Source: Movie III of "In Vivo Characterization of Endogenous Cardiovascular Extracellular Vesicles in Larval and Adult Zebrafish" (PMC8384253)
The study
The authors use transgenic zebrafish with fluorescent reporters to look for extracellular vesicles (EVs) made by the animal itself, and to image and extract them.

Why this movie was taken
It tests a ubiquitously expressed, secreted Annexin-V reporter, Tg(tbp:GAL4);(UAS:secA5-YFP), in living, anaesthetised larvae. Annexin-V binds phosphatidylserine, exposed on the outer surface of apoptotic cells and of some EV populations. Yellow is presumably the YFP signal, over greyscale brightfield. Top panel: a vessel of the peripheral circulation, with endothelium (dark blue dashes) and blood cells (light blue dashes) marked at the start; scale bar 5 µm. Bottom panel: the pericardial space between ventricle (green dashes) and pericardial wall (magenta dashes); scale bar 10 µm. Each panel has its own clock in seconds, and the two differ. Exact age and microscope for this movie are not stated.

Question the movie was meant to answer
Is there Annexin-V reporter signal in the circulation and in the pericardial space, and if so, what form does it take and how does it behave over time?

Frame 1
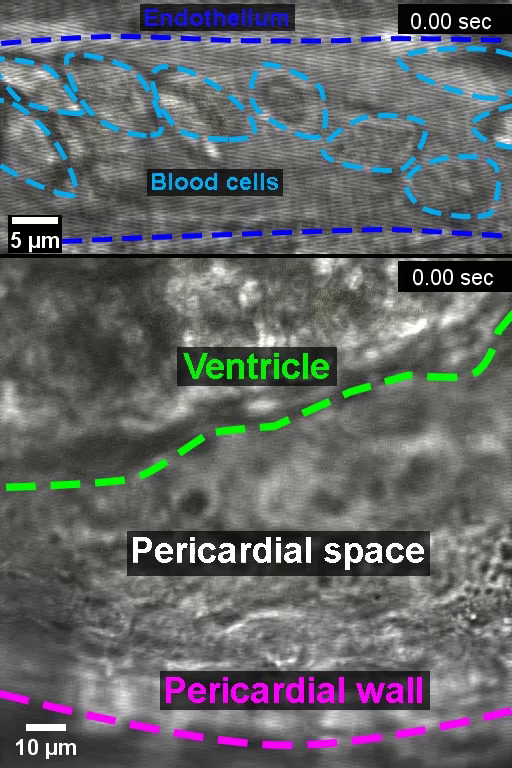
Two fluid compartments of a living larva are being probed for membrane that exposes phosphatidylserine. In the peripheral vessel, endothelium encloses a plasma-filled lumen about 20 µm wide. The oval blood cells, roughly 10 µm long, are probably mostly nucleated erythrocytes, which the heartbeat normally drives along. Around the heart, pericardial fluid fills the gap of several tens of micrometres between the ventricle and the pericardial wall. It has no through-flow like blood, but in other zebrafish work the beating ventricle stirs it.

Healthy cells keep phosphatidylserine on the inner leaflet of the plasma membrane. Apoptotic cells and some EVs expose it, so Annexin-V-YFP, secreted by cells throughout the body, can bind them from outside. Bound reporter should concentrate into spots that travel with their carrier, whereas unbound reporter should give only a diffuse haze. Binding alone cannot separate EVs from apoptotic fragments or other debris.

At this moment neither the plasma between the blood cells nor the pericardial fluid shows a clear reporter-positive particle. A faint tint over the ventricle is too weak and diffuse to distinguish from autofluorescence. The rounded shadows in the pericardial space are brightfield contrast and do not report phosphatidylserine. One frame cannot reveal flow or beating, and labelled particles may simply be out of focus or elsewhere.

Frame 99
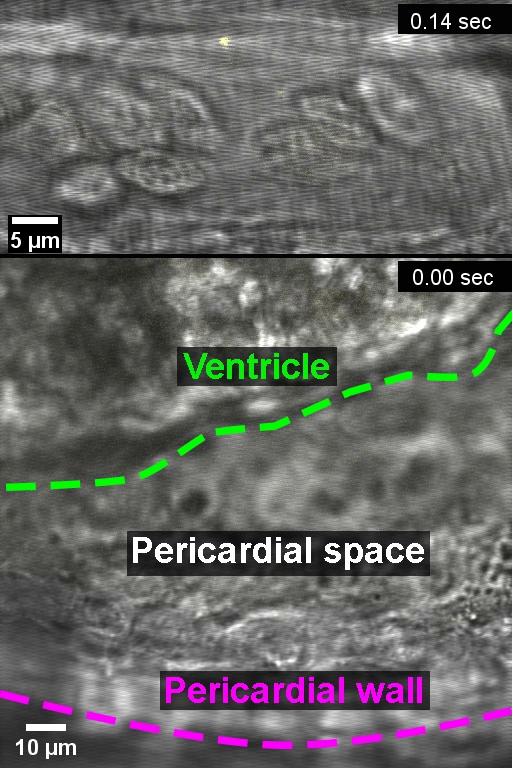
Blood is flowing through the peripheral vessel and, from 0.02 s, carrying a discrete Annexin-V-positive particle along the endothelium, the first clear candidate for circulating membrane that exposes phosphatidylserine. The compact spot advances in the same direction as the blood cells in successive views, which argues against detector noise or signal fixed in the wall. It slows from about 250 to 120 µm/s by 0.14 s while edging about 1 µm closer to the wall. Blood cells nearer the vessel axis slow much less and cover roughly three times its distance over the last 0.04 s. This fits laminar flow, in which plasma moves slowest beside the wall, and the shared slowing is probably a pressure pulse fading. Brief endothelial contact could also slow the particle.

The spot looks about 1 µm across, but blur may enlarge it, so its true size and identity (EV, apoptotic fragment or other debris) remain open. The blood cells show only a faint tint with no bright labelled rim, so most probably keep phosphatidylserine inside.

The pericardial view is still held at 0.00 s, so its stillness says nothing about the heart.

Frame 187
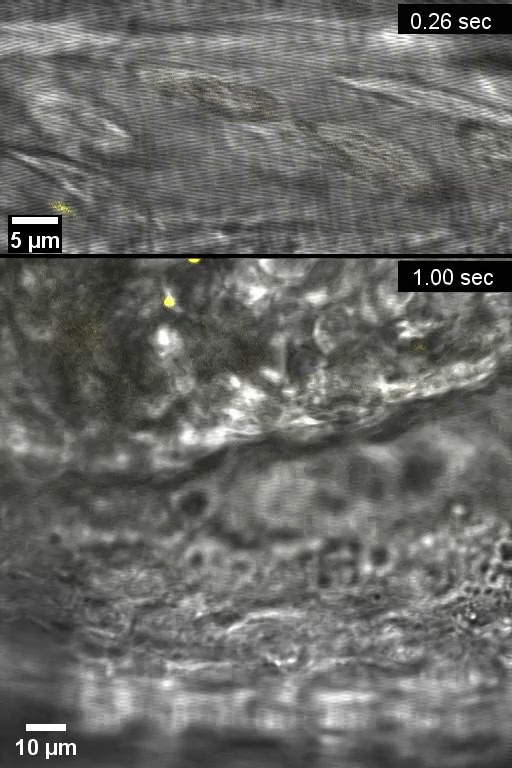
The heartbeat drives both fluids. In the vessel, blood slows until about 0.18 s and then surges. The particle beside the wall goes from about 75 to 600 µm/s by 0.24 s, and blood cells near the axis exceed 1 mm/s, so flow is strongly pulsatile and the vessel is probably an artery. That particle is leaving downstream at 0.24 s, so the smeared positive spot far upstream, near the opposite endothelium at 0.26 s, is a different one. The view is then held.

Around the heart, two small positive particles, each about 1 µm or less, cross the pericardial fluid. Each moves nearly 20 µm as the ventricle contracts from 0.20 s, and one then slips back about 3 µm by 0.40 s. A body about 10 µm across follows the same path at 0.72–0.92 s and is gone as the chamber refills at 0.96 s, probably through defocus. This supports to-and-fro stirring. Its crisp outline, patchy reporter concentrated at the rim and refractile interior suggest a whole phosphatidylserine-exposing cell, perhaps dying, or a phagocyte holding labelled debris.

Positive spots also appear inside the ventricle each time it fills. Two return to the same sites, within about 1 µm, at 0.48 and 1.00 s, which favours material attached to cardiac tissue over blood-borne cells. Autofluorescence is not excluded.

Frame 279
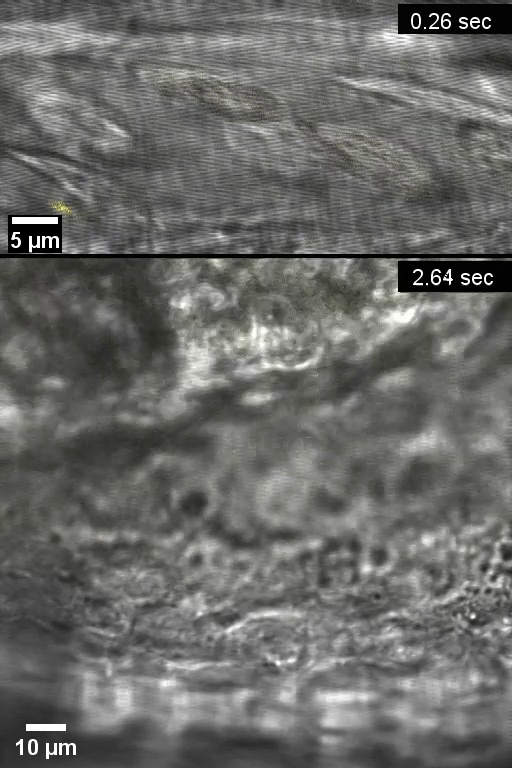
Small Annexin-V-positive particles are suspended in the pericardial fluid, and the beating ventricle pushes them about. This fits phosphatidylserine-bearing EVs better than the earlier 10 µm body, which does not reappear in this interval, though apoptotic fragments remain possible. Each spot is about 1 µm or less, near the optical limit, so true size is unresolved. A refractile particle without visible reporter moves through the same fluid until 1.20 s, so not everything suspended there is labelled.

The authors mark a candidate EV at 1.60 s, where signal is barely above background. From 2.04 s a clear particle lies near that site, beside stationary tissue. It shifts 3–4 µm away from the heart as the ventricle fills at 2.28 s and returns as it contracts by 2.44 s. Weak stirring there or a loose tether could explain so small a swing.

Another particle, close to the ventricle, moves toward the retracting wall from 2.40 to 2.52 s, covering about 10 µm with a brief slip back. At 2.56 s, as the chamber refills, a spot lies roughly 30 µm away, nearer the pericardial wall; if it is the same particle, the expanding ventricle displaced the fluid quickly. It is lost by 2.64 s, probably through defocus.

Positive spots still appear in the ventricle at every filling, and at 2.32 s a pair sits where it did at 1.00 s, which strengthens attachment to cardiac tissue.

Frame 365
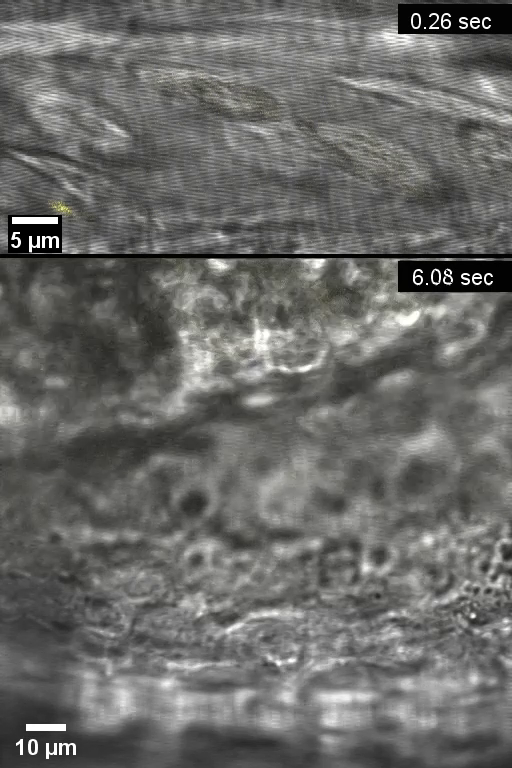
The ventricle keeps beating regularly, but through the roughly thirteen beats since 2.64 s no clear Annexin-V-positive particle crosses the pericardial fluid. The lone spots and the large body seen earlier are therefore intermittent in this plane. They are probably sparse and swept in and out of focus, and a few seconds is too short to infer clearance.

In the latest beat, the ventricle shrinks mainly between 5.84 and 5.88 s, stays small through 5.96 s, then refills abruptly by 6.00 s, probably as the atrium pushes blood in. By 6.08 s its wall is pulling away again. Across the interval one cycle takes about 0.26 s, close to 230 beats per minute.

Inside the ventricle, by contrast, positive signal a few micrometres across flashes at every filling, including 6.00 s, and is lost as the chamber contracts. The same few sites light up whenever the chamber is caught at the same phase. This points to material fixed to cardiac tissue and swinging through focus, since passing blood cells would not return to the same places.

The rounded shadows in the pericardial space keep nearly the same places after many beats, suggesting anchored or out-of-plane tissue rather than suspended cells. The vessel view is still held.

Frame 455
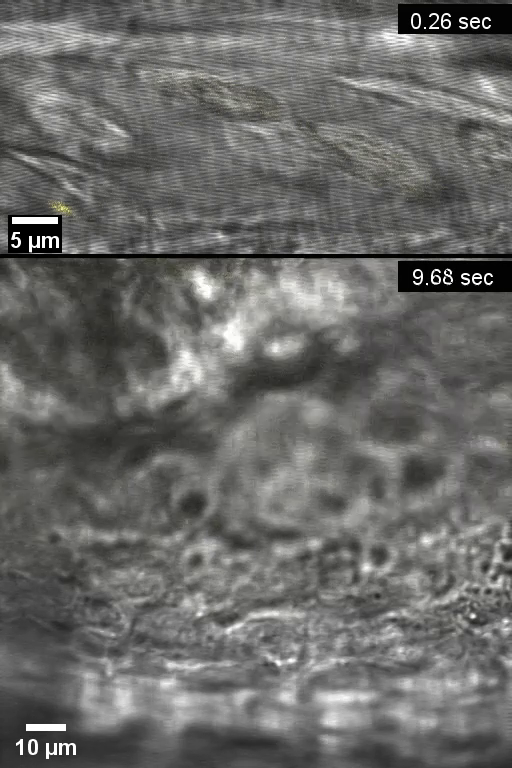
Small Annexin-V-positive particles are again suspended in the pericardial fluid after many beats, so phosphatidylserine-exposing material still reaches this plane and the empty beats before 6.08 s did not mean clearance. A faint spot shows at 7.52 s, and a second is followed from 9.56 to 9.64 s. At or below about 1 µm, it could be an EV or an apoptotic fragment. It lies at the edge of the stationary textured tissue, well away from the ventricle, and drifts only 2–3 µm while the ventricle stays contracted. That drift does not by itself show weaker stirring, because particles nearer the heart also almost stop in this phase. By 9.68 s, as the ventricle begins to relax, the particle is no longer clear, probably through defocus.

Inside the ventricle, positive signal still flashes at each filling. The patchy spot at 9.48 s is gone by 9.52 s as the chamber contracts, and its site matches one seen in earlier beats at the same phase, again favouring tissue swinging through focus. An elongated outline nearby, about 10 µm long, is probably an unlabelled erythrocyte.

The rhythm and the anchored shadows are unchanged; the vessel view is still held.

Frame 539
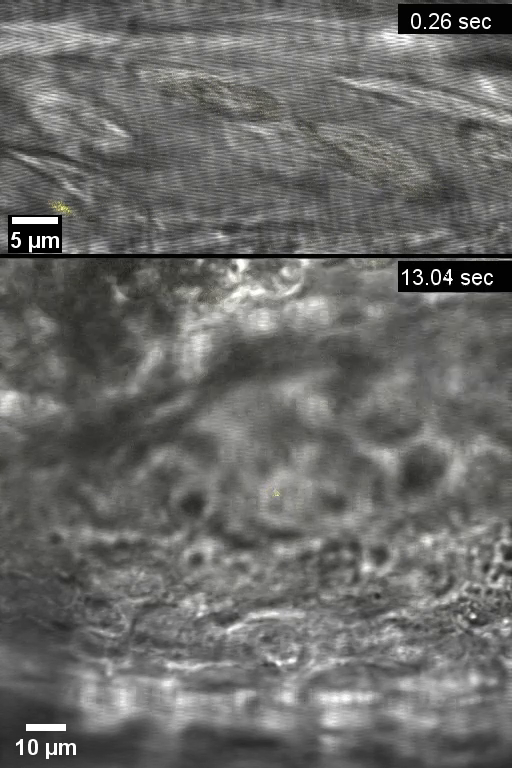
The contracting ventricle draws small Annexin-V-positive particles through the pericardial fluid, giving the clearest evidence so far that this material is suspended. One is visible at 10.60–10.68 s, and a faint one moves about 12 µm toward the heart between 11.60 and 11.64 s as contraction begins. In the latest beat the ventricle refills abruptly between 12.84 and 12.88 s, and a particle is distinct by 12.92 s. As the wall retracts, the particle travels about 5 µm in each of the next two 0.04-s steps, mostly along the heart surface and slightly toward it. By 13.04 s, with the chamber small, it has slipped back only 1–2 µm. The rounded shadows beside it hold their places, which argues against attachment to that tissue.

Fluid probably moves in to fill the space the ventricle vacates, then slows when the wall does. The particle's size, about 1 µm or less, fits an EV or a small apoptotic fragment, and its dimming at 12.96 s probably reflects motion or defocus.

Patchy signal still appears in the ventricle at every filling, including 12.92 s, at sites that match earlier beats of the same phase, so it is most likely fixed to cardiac tissue. The vessel view remains held.

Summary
The heartbeat moves two fluids in different ways, and each carries membrane labelled by secreted Annexin-V. In the vessel, blood carries a compact positive particle along the endothelium from 0.02 to 0.24 s. Flow is pulsatile: the particle slows from about 250 to 75 µm/s by 0.18 s, then surges to about 600 µm/s, while blood cells nearer the axis always move faster, as laminar flow would predict. A different particle lies upstream near the opposite wall at 0.26 s, when that recording ends.

Around the heart, the ventricle contracts and refills about every 0.26 s through 13.04 s. Contraction draws pericardial fluid into the vacated space and refilling displaces it, so particles move to and fro. A 10 µm positive body sweeps past at 0.72–0.92 s. Small particles of about 1 µm or less are clear at 0.20–0.40, 2.04–2.60, 9.56–9.64, 10.60–10.68 and 12.92–13.04 s, with fainter ones at 7.52 and 11.60 s. The beats from 2.64 to 6.08 s show none clearly, probably because particles are sparse and leave focus.

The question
The movie answers partly. Annexin-V signal is clearly present in both compartments, as sparse, discrete spots rather than an obvious haze. In the vessel (0.02–0.24 s) a spot travels with the blood and shares its pulse. In the pericardial space (0.20–0.40, 2.40–2.60 and 12.92–13.04 s) spots move with fluid displaced by the ventricle, while neighbouring shadows stay put, so they are suspended. Most blood cells lack a bright labelled rim, and a refractile particle suspended beside the heart (0.96–1.20 s) shows no reporter.

The movie does not establish that the spots are EVs. Blur and the optical limit hide true size, and apoptotic fragments or reporter aggregates remain possible. The vessel evidence spans only 0.26 s, and neither origin, abundance nor clearance can be judged.

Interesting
The 10 µm positive body (0.72–0.92 s) could be a dying cell or a phagocyte carrying labelled debris, and thus a local source or sink of small particles. A shed epicardial progenitor is another candidate, since such cells float in the larval pericardial space (PMC4048602). I have high confidence that it is cell-sized, because its outline is crisp, and low confidence in its identity. Macrophage, epicardial and caspase reporters with fast volumetric imaging could distinguish these.

Positive signal recurs inside the ventricle at every filling, and two sites return to within about 1 µm whenever the same phase is caught. This favours material fixed to cardiac tissue and swinging through focus over blood-borne cells, with high confidence in the attachment. Whether it is exposed phosphatidylserine or autofluorescence is open. Briefly stopping the heart in larvae with and without the reporter, with endocardial and myocardial markers, would test it.

One particle beside stationary tissue swings only 3–4 µm per beat (2.20–2.44 s), whereas particles near the ventricle move 10–30 µm. Mixing may be uneven and could bias where EVs meet cells, or that particle may be tethered. Confidence is low to moderate, because few particles were followed. Inert tracer beads tracked in beating and arrested hearts, alongside a non-binding mutant reporter, would separate flow from specific binding.

